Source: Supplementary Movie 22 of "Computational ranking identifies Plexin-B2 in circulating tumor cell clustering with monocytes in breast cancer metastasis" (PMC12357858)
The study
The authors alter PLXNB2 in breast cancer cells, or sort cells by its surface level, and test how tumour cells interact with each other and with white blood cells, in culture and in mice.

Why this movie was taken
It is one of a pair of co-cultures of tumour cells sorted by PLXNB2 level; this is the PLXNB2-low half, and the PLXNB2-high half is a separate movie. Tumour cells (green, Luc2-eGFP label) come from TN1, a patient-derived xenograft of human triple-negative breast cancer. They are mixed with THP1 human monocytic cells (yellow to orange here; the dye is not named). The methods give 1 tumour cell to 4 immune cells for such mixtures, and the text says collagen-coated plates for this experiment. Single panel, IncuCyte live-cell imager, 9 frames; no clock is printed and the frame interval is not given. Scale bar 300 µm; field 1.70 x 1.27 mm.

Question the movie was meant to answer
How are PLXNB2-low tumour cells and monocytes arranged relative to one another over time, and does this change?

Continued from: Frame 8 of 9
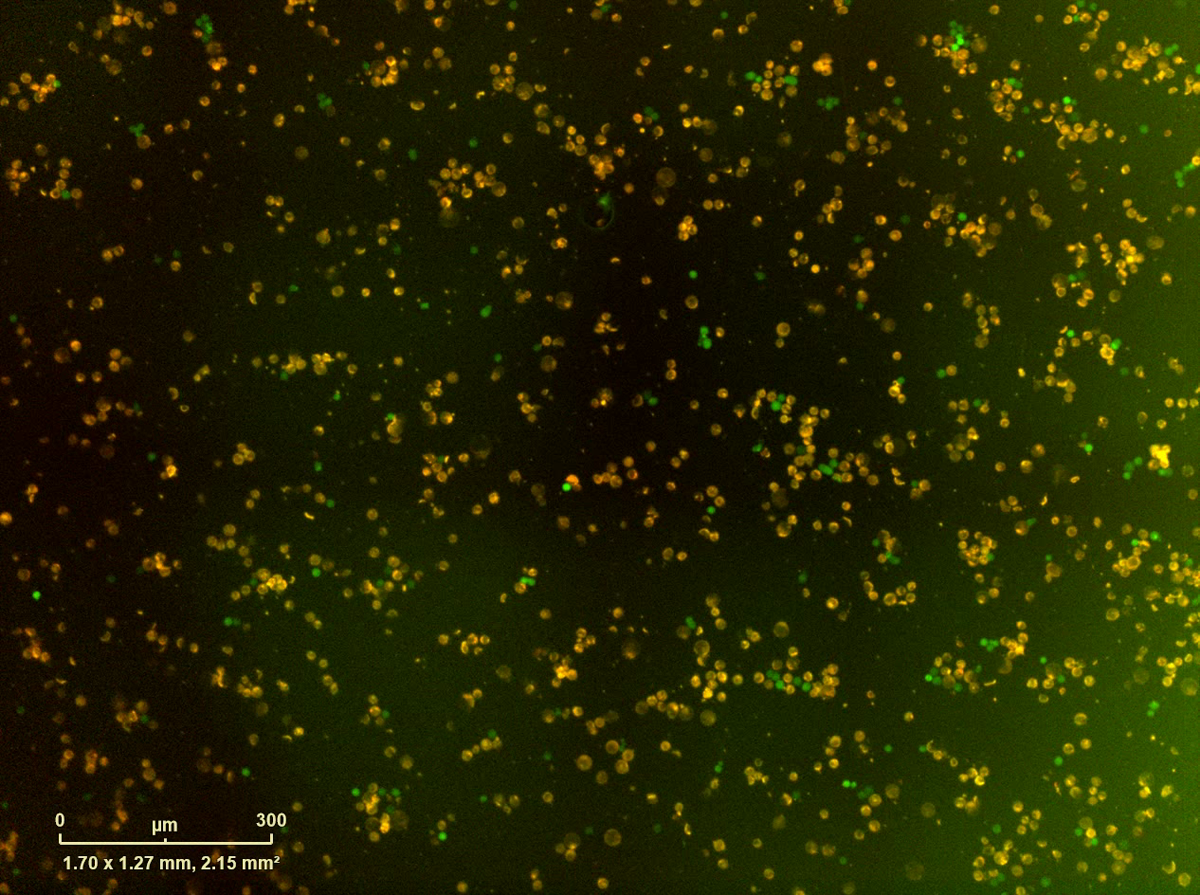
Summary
Plexin-B2 is a semaphorin receptor that can tune adhesion and cell tension, so this mixture tests what contact remains when tumour cells carry little of it. No frame interval is given, so times are frame numbers. In frame 1, round THP-1 monocytes and fewer, smaller PLXNB2-low tumour cells were intermixed and mostly dispersed. Frame 2 lost nearly everything, probably to focus, because frame 3 restored a dense layer; the PLXNB2-high movie is blank at the same frame. Frame 3 held loose, mostly monocyte groups and one mixed group near the top. Between frames 3 and 4 the tumour cells drifted together by about 40 µm, and by frame 6 the two brightest were moving about 150 µm per step, while crescents, many monocytes and an irregular eGFP patch stayed put; passive transport fits better than crawling. Tumour cells were then held: the stationary share was about a tenth in frames 3 to 4 and a third from frame 6 on. In frames 7 and 8 groups exchanged members, some enclosed tumour cells stayed, and one tumour clump left its monocytes. The probable process is drift and collision followed by weak adhesion. Frame 9 repeats frame 8 and adds no time point.

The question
The arrangement changes from dispersed intermixing (frame 1) to loose monocyte groups with mainly single tumour cells (frame 3), then to partial mixed clustering (frames 4 to 8). Tumour cells within reach of a monocyte rise from about 37% (frame 1) to 48% (frame 3) and 64% (frame 8), against roughly 25% for random free positions, and those touching another tumour cell from about 4% to 14%. The two types do not separate fully, and many cells remain outside. The movie therefore shows the trend, though the interval is unknown, frame 2 is unusable and counts near merged cells are approximate. It cannot by itself show what low PLXNB2 does. In the PLXNB2-high movie (Supplementary Movie 21), measured the same way, about 83% of tumour cells were near a monocyte in frame 8 and monocyte clumps were larger. That points to weaker association at low PLXNB2, but it is one field each and the high field began denser.

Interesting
1. Some groups persist at nearly fixed sites while neighbours drift, including one near the top that gains tumour cells (frames 3 to 8), and tumour cells beside monocytes stay put more often than others. Anchored monocytes may seed clusters. Confidence is moderate; tracking at short intervals on collagen and non-adhesive plates, with and without integrin blockade, would test this.

2. A row of three tumour cells appears to assemble by successive collisions (frames 3 to 5), then turned, travelled and folded without separating by frame 8. Incomplete separation at sorting is thus unlikely, and tumour-tumour adhesion can form despite low PLXNB2. Confidence is moderate for cohesion, low for mechanism; short-interval tracking, then removing calcium or blocking cadherins, would help.

3. Most tumour cells remain round through frame 8; the irregular eGFP patch, which grows a thin rim around a dark area with a dye-positive fragment, is an exception that may be spread or ballooning. Low PLXNB2 could limit spreading on collagen, but sorting damage, low viability or a short recording are equally plausible. Confidence is high for shape and low for cause; viability dye, matched PLXNB2-high and unsorted cells, and PLXNB2 re-expression would separate these.

